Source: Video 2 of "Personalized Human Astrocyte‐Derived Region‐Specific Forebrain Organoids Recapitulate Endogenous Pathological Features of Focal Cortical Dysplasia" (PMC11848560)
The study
The authors reprogram astrocytes from surgically removed brain tissue of patients with focal cortical dysplasia type II (FCD II), a cortical malformation that causes drug-resistant epilepsy, into induced pluripotent stem cells. They grow these into dorsal and ventral forebrain organoids and compare them with control organoids in cell types, gene expression and activity.

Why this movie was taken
It is part of the recording of spontaneous calcium activity in intact ventral forebrain organoids (VFOs), made up mainly of inhibitory neurons, at about 13-14 weeks. Left panel (VFO-C3): control organoid; the exact source of line C3 is not clear from the main text. Right panel (VFO-P4): organoid from patient 4, a sporadic case with no defined mutation. Green is the calcium dye Fluo-4 AM, brighter when intracellular calcium rises. Confocal imaging, one frame every 3 s, 100 frames, about 5 min. No stimulus is described. No scale bar or clock is visible in the frames supplied.

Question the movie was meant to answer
What does spontaneous calcium activity look like across each organoid over time, and does it differ between control and patient?

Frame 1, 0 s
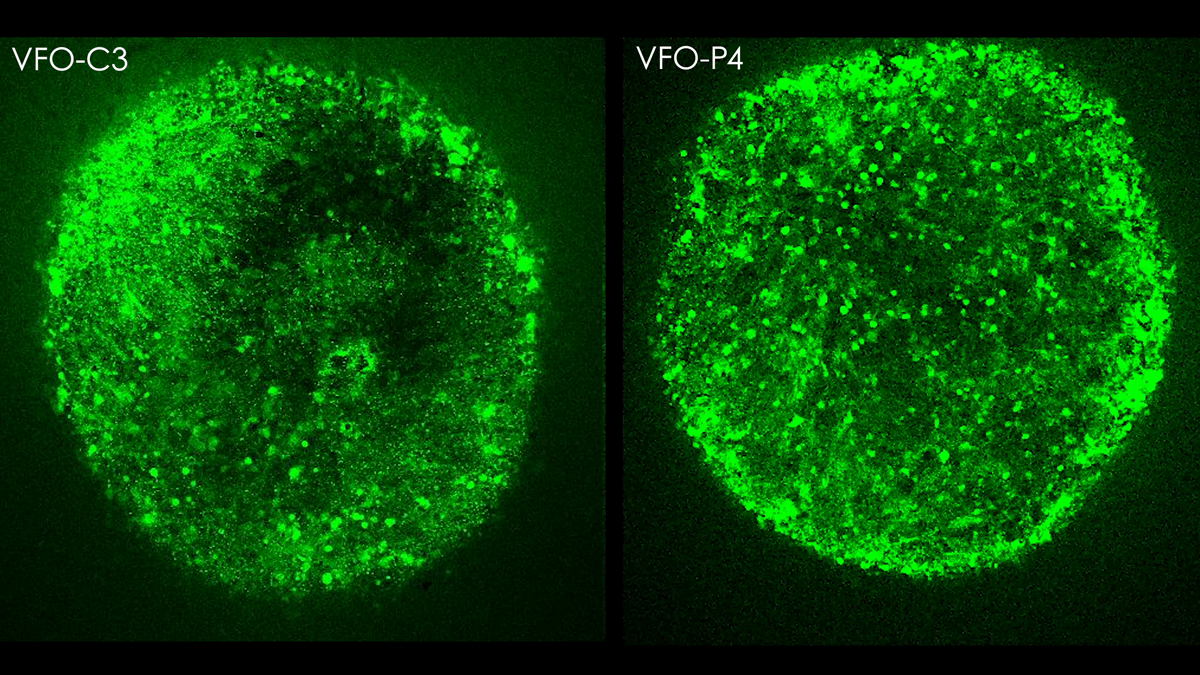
These two ventral forebrain organoids are balls of human tissue made up mainly of inhibitory neurons, probably with some progenitors and glia. When a neuron fires, voltage-gated channels admit calcium; receptors and internal stores can add more, and pumps then clear it over seconds. In immature neurons elsewhere, GABA itself can depolarize cells and trigger calcium entry, so inhibitory tissue need not be silent. With no stimulus described, the recording asks which cells raise calcium on their own, whether neighbours do so together, and whether patient tissue differs from control. At one frame per 3 s, it can follow slow transients but not single spikes.

Both organoids hold dye-loaded cells at the outset. In the patient organoid, many discrete rounded somata stand out across the interior, amid fainter signal that probably comes from processes and out-of-focus cells, and a dense rim borders them. The control is patchier, with one strongly labelled flank, a weakly labelled interior region and a ring of cells around a small dark space, possibly a lumen. Fluo-4 brightness also depends on dye uptake, depth and cell health, and the rim loads most easily, so this single frame cannot show that patient cells are more active; only changes over time can.

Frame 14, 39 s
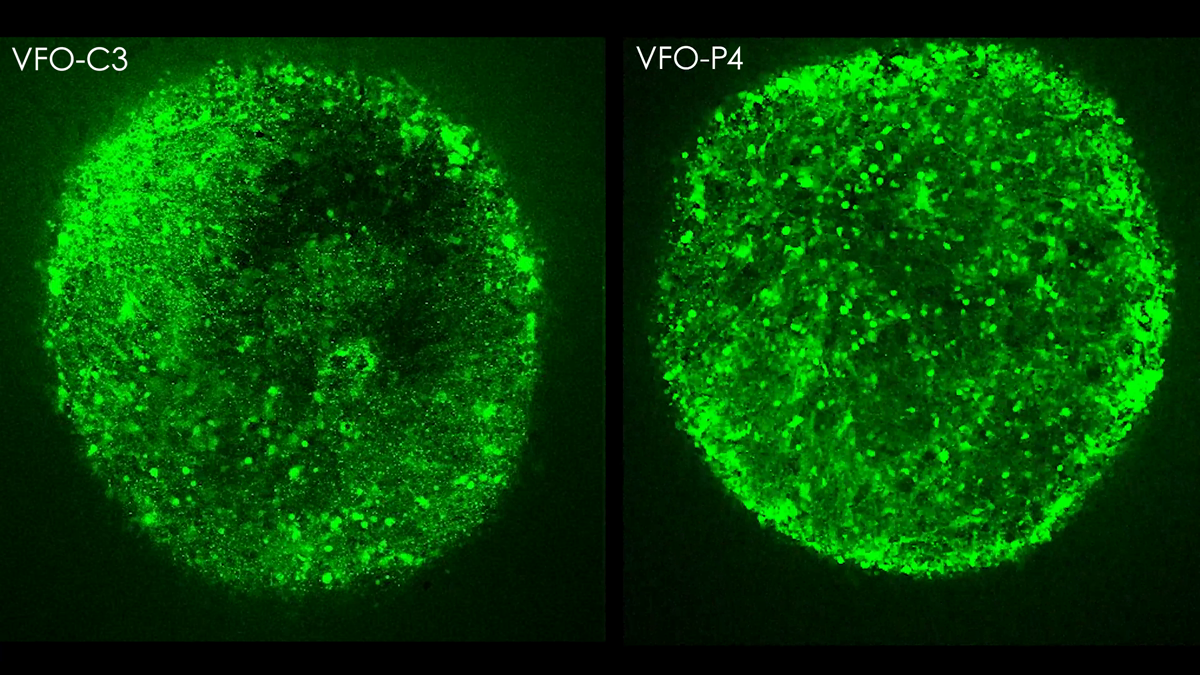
The patient organoid is active in local bursts, with patches of tissue raising calcium while the rest stays near baseline. By 6 s several separate patches had brightened, the largest on the flank of the interior opposite the dense rim. By 12 s that patch had changed shape, fading in part while an adjacent zone stayed bright, and a neighbouring patch had grown. Most of this signal had subsided by 18-27 s. Another flank patch lit at 27 s, a larger one beside the dense rim at 30 s, and at 39 s a star-shaped focus appears in the upper interior.

The rises fill the mesh between somata, and the conspicuous round cells outside each patch barely change, so their brightness probably reflects dye load or resting calcium. Rises lasting several seconds could be bursts in neuronal processes, or store release in glia or progenitors; the star, with arms running out from one body, hints at an astrocyte-like cell. Fluo-4 alone cannot separate these.

The control is active too, on a smaller scale. A few interior cells flare at 9 s, and a compact group at the margin of the strongly labelled flank lights within one frame at 18 s, then recovers over about 20 s.

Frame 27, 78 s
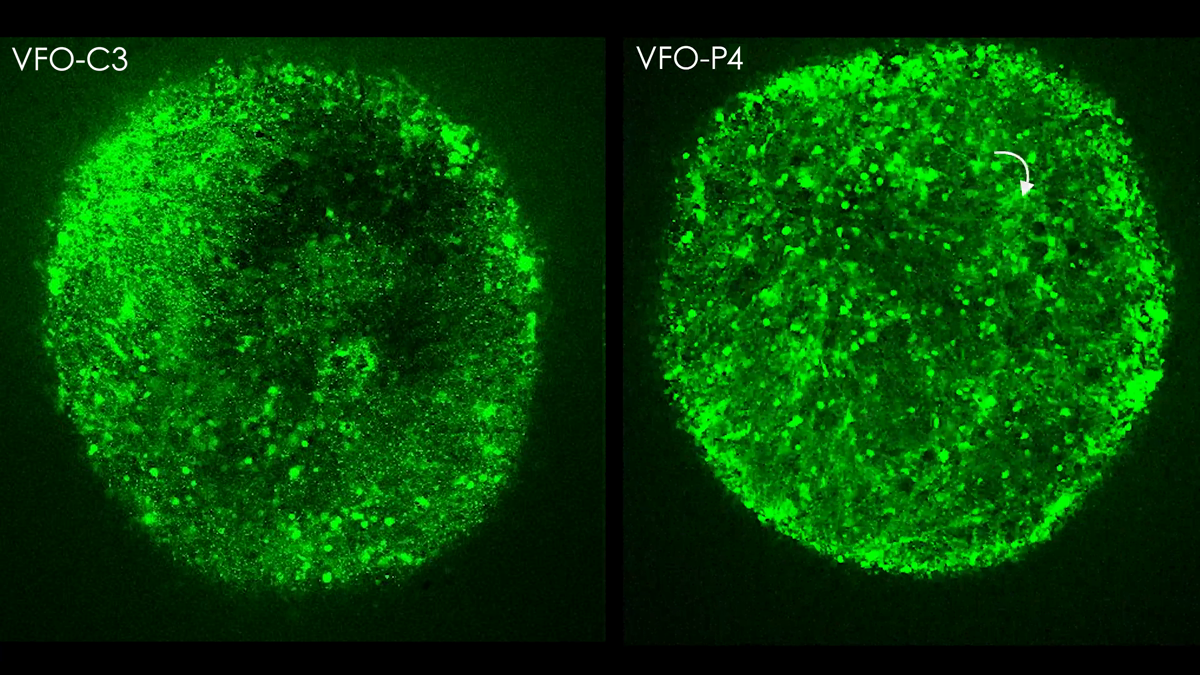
The patient organoid now shows calcium activity that passes between neighbouring patches. As the star-shaped focus fades, two compact patches light at 51 s, one toward the dense rim and one toward the opposite flank, and dim by 60 s. At 63-66 s two large patches flare in the upper interior, and a third, just as distinct, lights next to the earlier rim-side site. By 72 s these are dimming, and by 78 s an adjoining patch along the authors' curved arrow has brightened while the starting patch has faded.

The step covers roughly a tenth of the organoid's width in 12-15 s, or about half a soma diameter per second. If somata are about 10 µm, that is near 5 µm/s, far slower than axonal conduction and somewhat below the 9-23 µm/s of waves in cultured astrocytes [PMC5640625]. The two patches adjoin without a front visibly sweeping between them, so relay by gap junctions or released ATP, slow neuronal recruitment and chance succession all remain possible.

The control has smaller events: a compact group beside the strongly labelled flank at 45-60 s, a patch within that flank at 60-66 s, and a streaky group of cells that brightens from 66 s and is still rising at 78 s.

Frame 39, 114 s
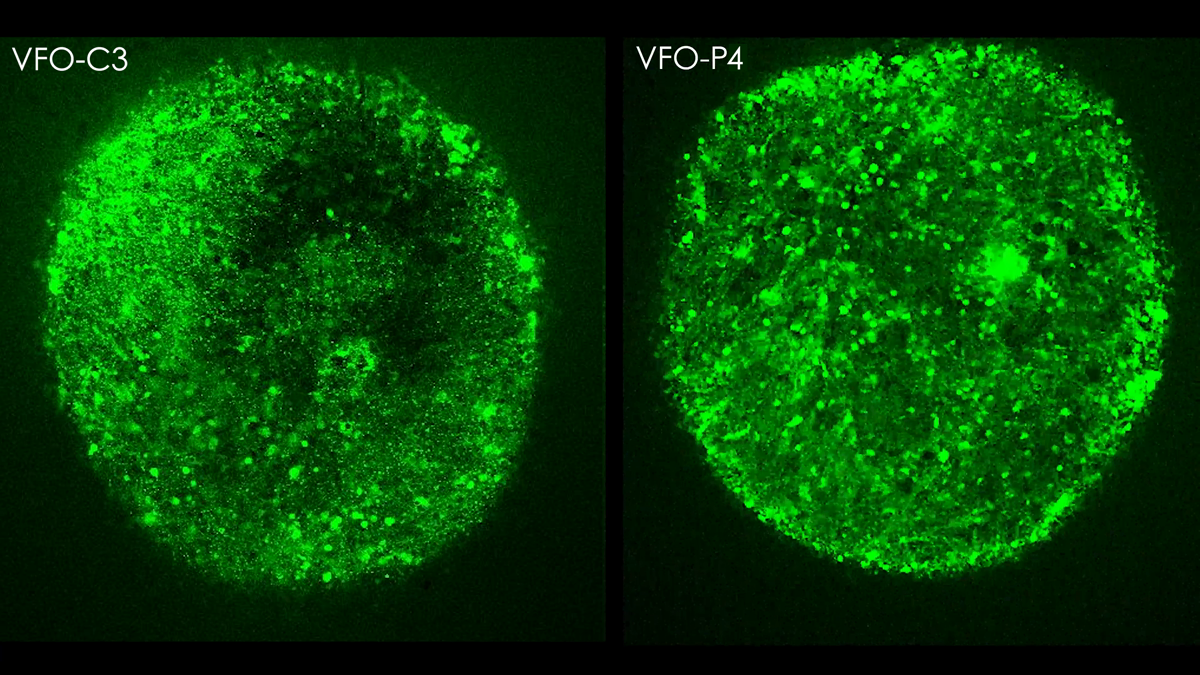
The patient organoid keeps producing separate local calcium events rather than one organoid-wide burst. The patch at the authors' arrowhead peaks at 81 s and has mostly subsided by 90 s. Deeper patches light out of order, the farthest at 78 s and one between at 84 s, so they do not extend a single front. A frayed patch lights in the central upper interior at 93 s, and as it fades another lights toward the opposite flank at 102 s. By 111 s a patch near the rim is growing and a strong, compact flare has risen from near baseline within one 3 s frame. It sits in a gap between patches that lit about 30 s earlier, in tissue that had not itself responded.

The flare's dense core and frayed edge span six or seven soma diameters. It widens around a fixed centre until 114 s and no farther. Calcium could have passed between a few glia or progenitors, or filled the bushy arbor of one astrocyte-like cell, since calcium elsewhere can surge through a whole astrocyte [PMC11649242]. A clustered neuronal burst would also fit.

In the control, a small group at the margin of the weakly labelled region flares at 81 s and fades by about 96 s, while a bright soma beside it also rises. Another small event follows at 108 s.

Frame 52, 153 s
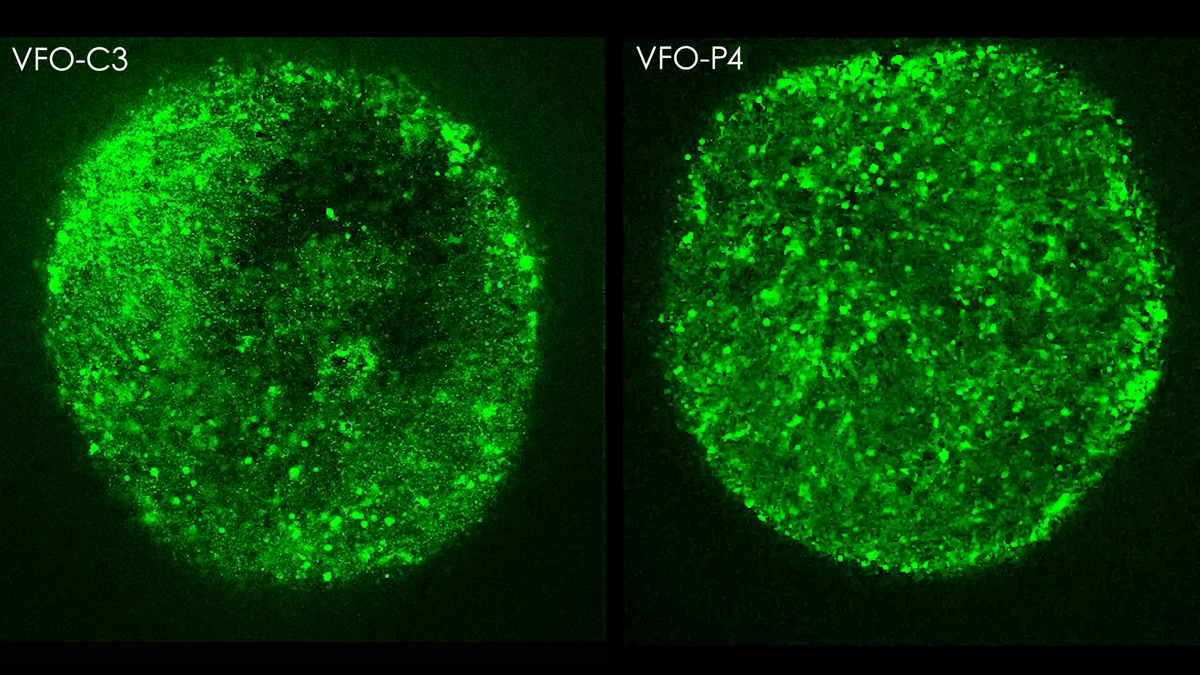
The patient organoid finishes a cluster of local events and then falls quiet. The strong flare, which rose within one 3 s frame, clears more slowly. At 120 s it is still bright but breaking into patches, by 126 s only scattered cells and processes stay raised, and by about 132-141 s the tissue is near baseline. Fast rise and slow, uneven recovery fit calcium released or admitted quickly, then pumped out and back into stores. This suits glia or progenitors, but a prolonged neuronal burst could decay similarly.

The patch near the rim fades by 120 s, as does one on the opposite flank soon afterwards. At 123-126 s a compact group lights at the crest of a curved row of cells and has largely faded by 132 s without visibly spreading, so not every focus starts a relay. Apart from a faint, elongated group near the rim at 132-144 s, little then happens until 153 s.

The control is active during this lull. A narrow streak at the inner edge of its strongly labelled flank lights at 135 s, lengthens by 138-141 s to about three times its width, and fades by 150 s. Its shape suggests an elongated cell or aligned processes, probably radial-glia-like, though a neurite bundle would fit.

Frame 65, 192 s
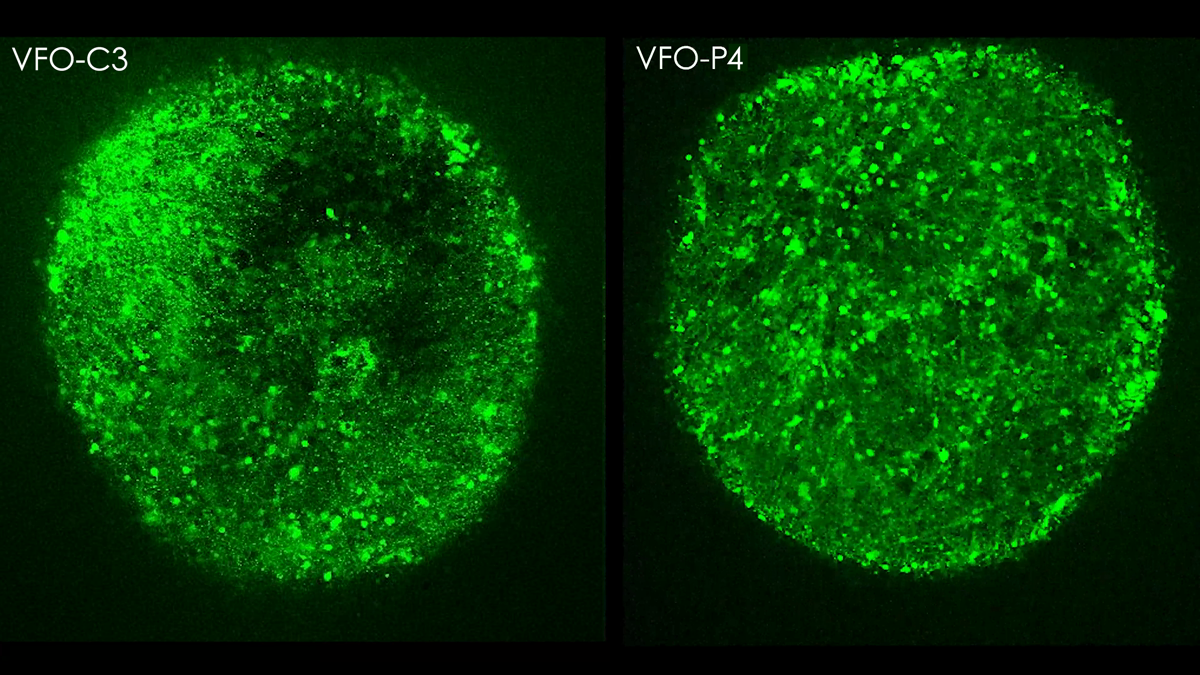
The patient organoid comes out of its quiet spell with a second sequence of neighbouring calcium rises, this one following a curved row of cells deep in the interior. At 159-165 s cells at the row's start brighten. By 168-174 s a compact group farther along is brightest, dimming by 180 s. At 183-186 s two adjoining patches flare beyond the row's end, near the authors' arrowhead, and are fading by 192 s.

The signal covers roughly a fifth of the organoid's width in 24 s, close to the first sequence's pace, which fits relay among glia or progenitors. The order is imperfect, however: a patch beyond the row's end and another back toward the flank both light at 168 s, so nearly independent activity and slow neuronal recruitment remain possible.

A large frayed patch in the upper interior lights at 162 s, widens by 165 s and fades by about 177 s. It largely covers the site that lit at 93 s, so that tissue can respond again after about 70 s. Dark round gaps in it look like cell bodies wrapped by responding processes.

In the control, several small foci light along the strongly labelled flank between 156 and 168 s, and a streak at its inner edge at 180-192 s. They are smaller, but the organoid is not silent.

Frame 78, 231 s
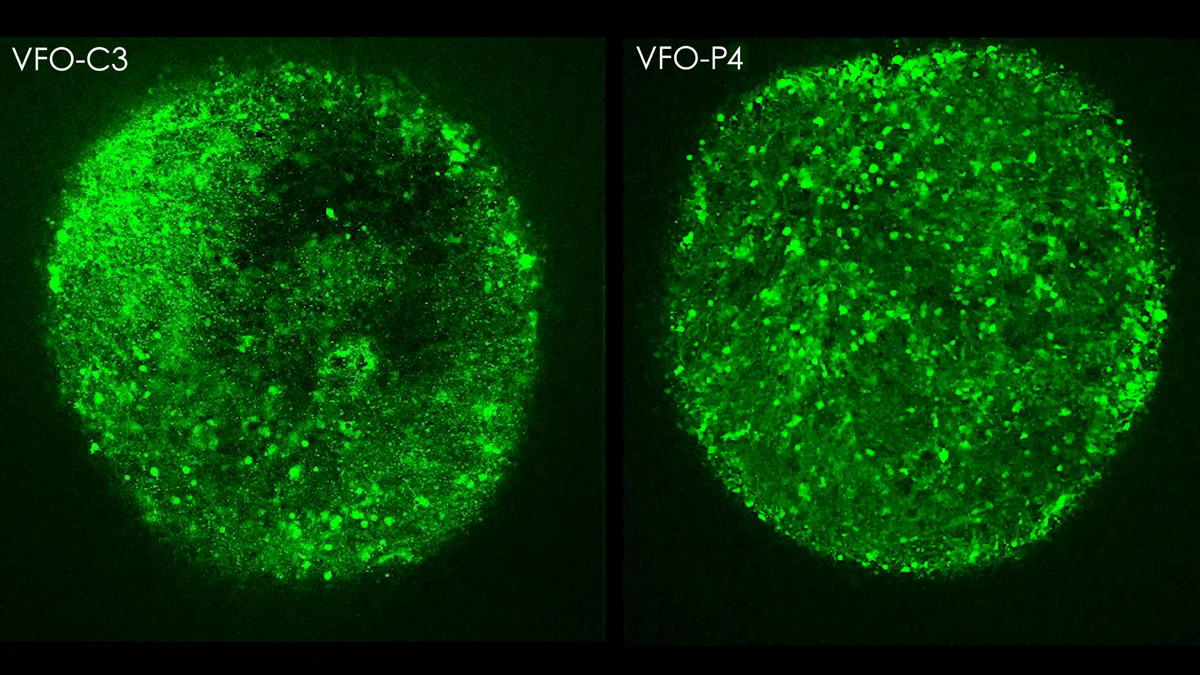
The patient organoid falls quiet again after its second sequence. The last patches beyond the curved row are still raised at 195 s and near baseline by about 201 s, as pumps finish clearing calcium from the cytosol. A weak, small spot in the interior at 201-204 s is the only later rise, and no distinct patch or travelling sequence appears before 231 s.

Stores may be refilling and receptors recovering, or triggers may be scarce. The round somata stay bright and the tissue stays in focus, so the silence is not simply lost imaging. The rim has nevertheless dimmed by more than a third since the start, and the interior mesh slightly, so dye loss or rundown under the laser could contribute.

The control now gives the clearer event. A compact group in the strongly labelled flank flares at 195 s from near baseline and recovers over about 15-20 s, while the patient tissue beside it in the recording is clearing. Over this stretch the control is, if anything, the more active of the two, so the difference seen so far lies in the size and number of patient episodes rather than in activity being present or absent.

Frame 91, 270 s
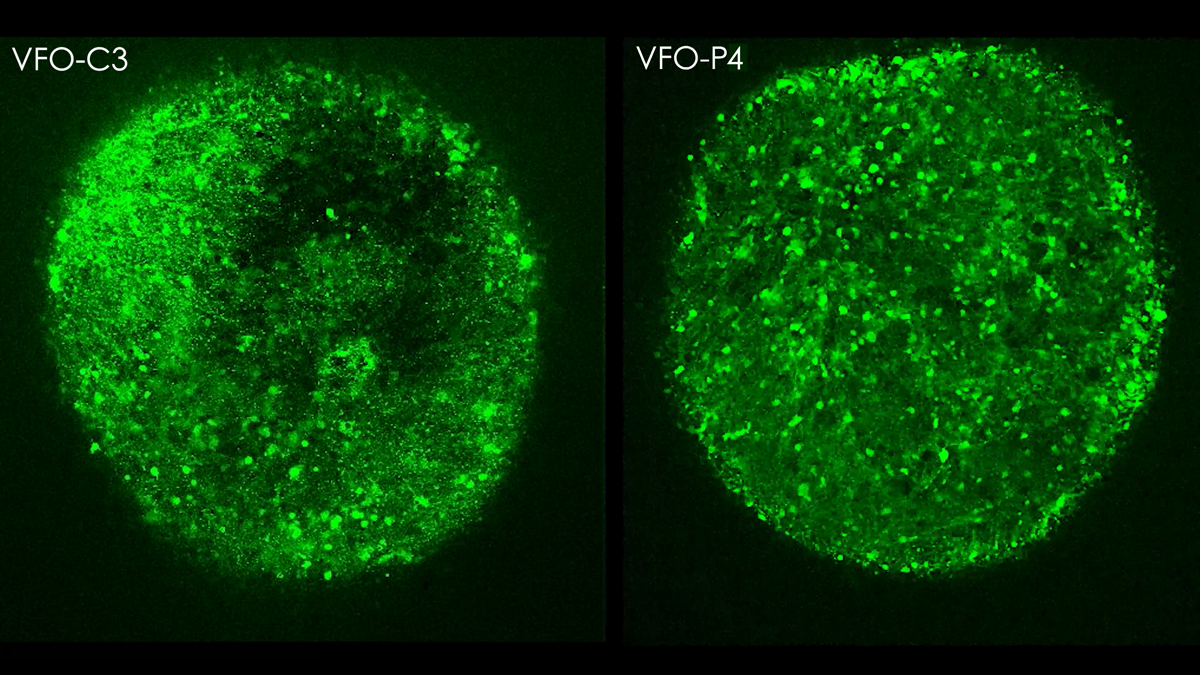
The patient organoid is mostly quiet but not silent: after about 45 s with no distinct event, two small patches light. One appears at 249 s on the flank opposite the dense rim, over part of a site that had brightened about 70 s before, and fades by about 258 s. The other appears at 267 s within the area where the first travelling sequence ended, and is already dimming at 270 s. Neither visibly spreads.

These late events rise about 40-45% above baseline and cover less than half the area of the large earlier patches, which rose about 70-90%. The cells can therefore still respond, and the same sites can be used again. Rarer triggering, smaller releases from stores or gradual decline under repeated laser exposure could all explain weaker activity. The round somata stay bright, but mesh and rim are dimmer than early on, which makes small events harder to see.

The control shows only a faint spot at 255-258 s beside its weakly labelled region. Both organoids are thus far quieter than in the first minutes. A short recording window could over- or understate their difference, and one organoid per group cannot establish a patient effect.

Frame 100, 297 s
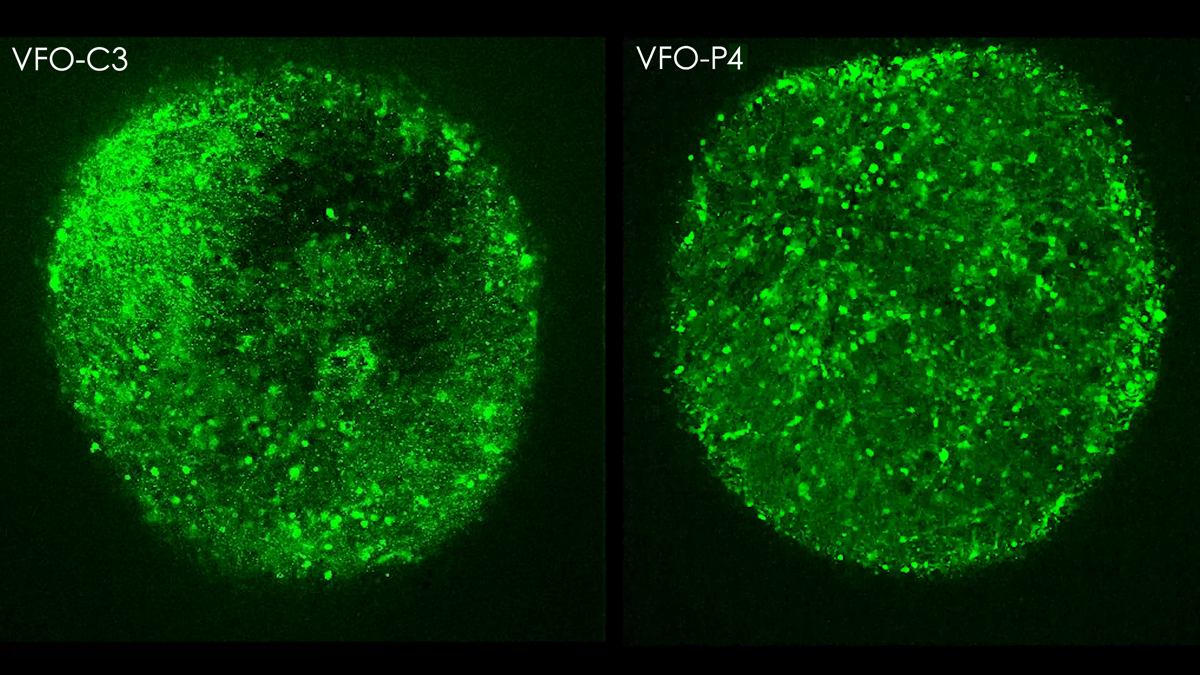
The patient organoid ends the recording nearly at rest. One small patch lights at 279 s inside the area where the second travelling sequence ended, and fades by about 285 s; no other patch and no travelling sequence follows before 297 s. With the earlier late events, this shows that the tissue can still trigger, but rarely and weakly after more than three minutes of larger episodes. Rundown under the laser, or an ordinary pause between clusters, remains possible without a later burst to decide.

The control closes with the last event: a site in its strongly labelled flank rises from 291 s and is still bright at 297 s. The same site had brightened modestly at about 60, 140, 190 and 230 s, so one small group of cells seems to trigger repeatedly.

Over five minutes, both organoids raised calcium spontaneously, but the patient's events were about three times as many and mostly larger. Their slow succession and frayed shapes probably reflect glia or progenitors, so they are not direct evidence of inhibitory neurons firing excessively. Separating these would need cell-type-specific sensors, faster imaging or a sodium-channel blocker, plus more organoids per group.

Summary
Both ventral forebrain organoids contain cells that raise calcium unprompted, through channels or store release, then pump it away. The patient organoid did this in many local patches: several by 6-12 s, others at 27-51 s, then large ones at 63-66 s, after which an adjoining patch lit at 78 s. A strong flare rose within one frame at 111 s and cleared over about 20 s. After a near-quiet spell at 132-156 s, a second sequence followed a curved row of cells at 159-192 s. Only small, weak patches followed, at 201, 249, 267 and 279 s.

The control was active too, in smaller patches and streaks, mostly along its strongly labelled flank: at 9, 18, 45, 60, 66, 81, 108, 135, 156-168, 180, 195 and 291 s. The patient had about three times as many events, typically about twice as large in area.

Patient activity ran mainly through the mesh between somata. Frayed patches five to seven soma diameters wide suggest glial or progenitor arbors, though neuronal bursts remain possible.

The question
The movie answers partly. Spontaneous activity is local, irregular and never organoid-wide in either organoid. They differ in degree: at its 9 s peak, about 6% of the patient tissue was raised at once, against under 1% at the control's peak. Clear sequences of neighbouring patches (63-81 s, 159-186 s) appeared only in the patient. After about 198 s both were much quieter, and the control's 195 s event was then the clearer one. This shared decline could be rundown under the laser; the patient's rim also dimmed by about 40% over the movie. The control's flank is close to saturation, so some of its events may be hidden. One organoid per group cannot assign the difference to disease: dye loading, depth, cell composition, health and line background could contribute. Nor can this dye show that inhibitory neurons caused the events.

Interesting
1. The patient's sequences advance by steps between fixed patches, at about half a soma diameter per second, near 5 µm/s if somata are about 10 µm. Waves in cultured astrocytes run at 9-23 µm/s [PMC5640625]. Each patch could be one astrocyte-like arbor or a small coupled group. Confidence is moderate for slow steps, low for relay and cell type. Test with sparse cell-type-specific sensors, tetrodotoxin, and purinergic or gap-junction blockers.

2. Some sites respond repeatedly. One patient site lit at 93 and 162 s, a flank site at 177-180 and 249 s, and the ends of both sequences lit again at 267 and 279 s; one control flank site brightened about five times. Certain cells may be preferred triggers. Confidence is moderate for repetition, low for cause. Test with longer recordings, event-origin maps and staining of the same tissue afterwards.

3. One control soma beside the weakly labelled region brightened at 78-84 s as a neighbouring group flared, partly recovered, then climbed by about 114-120 s and stayed bright to the end. A soma in the strongly labelled flank made a similar lasting switch between about 100 and 120 s. They could hold lasting high calcium, through injury or altered pumping. The gradual sideways drift was far too small and smooth to explain such steps, though axial movement is not excluded. Confidence is low for cause. Test with volume imaging, a ratiometric calcium dye and a viability dye.

